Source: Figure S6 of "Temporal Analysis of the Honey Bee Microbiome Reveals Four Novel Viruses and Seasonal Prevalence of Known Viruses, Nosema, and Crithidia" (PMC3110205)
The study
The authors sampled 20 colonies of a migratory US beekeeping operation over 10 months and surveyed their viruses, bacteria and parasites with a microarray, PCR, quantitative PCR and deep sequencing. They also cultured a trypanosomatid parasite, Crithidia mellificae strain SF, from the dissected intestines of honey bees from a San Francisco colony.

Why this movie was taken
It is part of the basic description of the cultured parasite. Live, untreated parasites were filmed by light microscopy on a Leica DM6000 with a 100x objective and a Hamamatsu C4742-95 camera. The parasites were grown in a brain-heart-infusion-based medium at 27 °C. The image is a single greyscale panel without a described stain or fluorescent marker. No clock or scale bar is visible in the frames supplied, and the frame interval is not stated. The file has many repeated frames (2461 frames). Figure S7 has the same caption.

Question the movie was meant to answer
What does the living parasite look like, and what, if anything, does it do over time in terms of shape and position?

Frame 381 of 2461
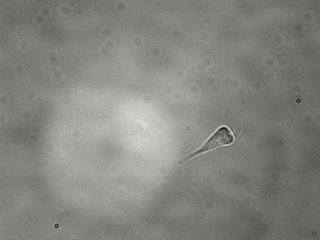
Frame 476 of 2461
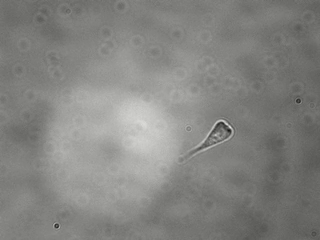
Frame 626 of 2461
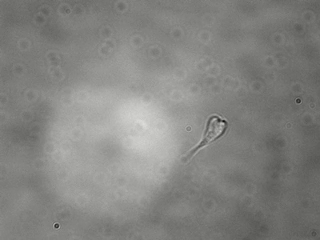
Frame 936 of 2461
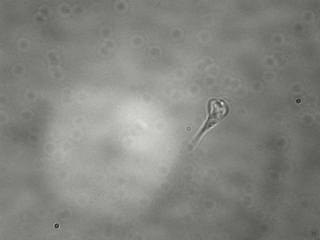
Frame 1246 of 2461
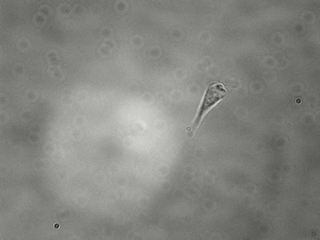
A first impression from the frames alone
The rule linking flagellum side to turning direction seems to flip between the early and late movie. Frames: around 381-493 and again around 1246-1477 the flagellum lies mostly to one side and the front turns slowly toward that side. From about 1616 to 2109 only a stub shows at the corner away from the fixed ring, yet the front turns toward the ring, away from the flagellum. Late discrete sweeps also move the front opposite to the sweep. Established: in trypanosomatids a tip-to-base beat pulls the cell, while base-to-tip beating pushes or reorients it. Inference: a pulling flagellum held to one side should steer the front toward itself, and a pushing one should steer it away. The sign flip, together with the loss of forward travel after about 1461, could therefore mark a reversal of wave direction even though the wave is not resolved. The notes describe both patterns but do not treat the flip as a signature.

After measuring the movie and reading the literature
Parasite's steering flip is not borne out
In a film of one bee parasite, the apparent reversal of how its whip-like flagellum steers it is not a reliable switch: slow turning follows the flagellum in only two of four early stretches, and quick body movements, where they can be linked to the flagellum, are opposite to it both early and late.

The first reader proposed that one cell steers toward its flagellum early and away from it late, and that this flip could betray a reversed flagellar wave. First, what could not be tested: the wave is unresolved and the frame interval unknown, so no mechanism can be settled here.

Part of the description is sound. In frames 300-561 the flagellum leans left and heading turns left by 14.5 degrees; in 1246-1521 it leans right and heading turns right by 16. Later a stub is sometimes visible at the left front corner while heading falls about 50 degrees to the right. But the early rule holds in 2 of 4 epochs: in 60-300 and 1000-1246 the flagellum also points right and net turning is +3 and -0.3 degrees. The late turn is also tail-led: the tail swings about 20 pixels, the front under 4.

Compared at one timescale, the evidence for a flip disappears, though unevenly. In 300-561 and 1000-1246 the body yaws opposite to the flagellum (large swings 8/10 and 7/8; rho about -0.75). Late, the sign is the same (4/5; rho -0.46) but not significant alone. With automatic detection, heading steps left at 12 of 15 late flagellum appearances, against 26 of 52 early. Figure S7 shows the opposite response in 3 of 5 epochs (13/17 large swings overall). Against me: frames 1-300, 561-1000 and 1246-1521 show no reliable coupling (10/20, 2/3 and 10/15, the last only 5/15 with the second heading measure), nor do the last two S7 epochs. So the same-sign claim covers one of the reader's two early epochs, not both. Removing the built-in bias from measuring flagellum angle relative to the body changes little, and an injected artificial flagellum biases heading the other way in both movies.

My inference is that the opposite yaw is viscous recoil, which need not report wave direction, and that the flip came from comparing slow turning with fast recoil. About 70% likely.

Flagellum behaviour does change around 1521, from often extended to mostly unseen with intermittent sweeps. This resembles the asymmetric turning beat known in Leishmania, and base-to-tip beating is cited for other Crithidia, but most clockwise turning falls outside visible sweeps, and sticking to the glass remains possible.

The source paper mentions only visible flagella and motility; Figure 6 and both supplementary tables add nothing on steering. One cell shows the late change. I rate it a known kind of behaviour, of low interest.

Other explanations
(a) Reversed wave direction shown by a sign flip (first reader). For: slow side/turn pairing in 300-561 and 1246-1521 differs from late. Against: slow rule fails in 2 of 4 early epochs; in 300-561 the fast sign already equals the late one; no wave resolved. A reversal is not excluded, but the flip is not evidence for it. About 25% that base-to-tip beating contributes late.
(b) Partial sticking of front or flagellum to glass. For: late pivot near the front. Against: the front still jerks at sweeps. Untested. About 30%, may coexist with (2).
(c) Bulk flow or drift. For: in 300-560 mid-body moved 9.1 px sideways and 0.9 px forward, so early 'forward travel' was itself inconsistent. Against, weakly: one free speck beside the front stayed within a few pixels in about 1921-1966; its track is unreliable elsewhere. About 15%.
(d) Flagellum entering the body mask. Against: injected-flagellum bias is toward the flagellum in both movies. Under 5%.
(e) Roll or tilt changing the apparent side. For: tail out of focus around 1681-1861. Not testable in one focal plane. About 20%.
(f) No coupling, chance grouping of epochs. For: 3 of 5 early S6 epochs and 2 of 5 S7 epochs show none. Against: p<=0.006 in two S6 epochs, and repeat in S7. About 5%.

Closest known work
Nearest: PMC7595685 (passages read), Leishmania: symmetric tip-to-base beat swims; asymmetric base-to-tip beat of fixed polarisation rotates the cell. Same: sweeps with body rotation. Differs: 400 Hz films resolve the wave, here it is unresolved.
PMC5110981 (passages read): Leishmania wave reversal, about 30 deg reorientation per beat, turning about a point; cites base-to-tip beating in C. oncopelti, C. fasciculata, C. deanei. Here 2-8 deg steps at unknown timing.
PMC11520290 (passages read): C. fasciculata adhesion and flagellar shortening; bears on rival (b).
PMC5308837 (passages read): trypanosome swimming; reference list includes C. oncopelti wave reversal (Sugrue 1988).
Left as new: only that opposite flagellum/body movements and late one-sided sweeps can be measured in C. mellificae SF, in two movies and one movie respectively.

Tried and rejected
An energy kymograph found the flagellum in only 21% of frames and mistook a free speck (about 1846-2000) for it; replaced by a ridge detector with 1826-2040 excluded. First S7 heading had 180-degree flips, fixed in a check. Same-frame side against heading deviation was near zero late (-0.04), -0.73 in 300-561 and inconsistent elsewhere. Sweeps as the sole ratchet for the late turn: not supported (-0.49 deg per frame inside, -0.82 outside). The eye-picked 13 of 13 onset result was replaced by automatic 12 of 15. Looser and stricter detector thresholds kept the two coupled epochs (rho -0.68 to -0.95) and kept 1246-1521 non-significant. A file-name error stopped; rerun in a check.

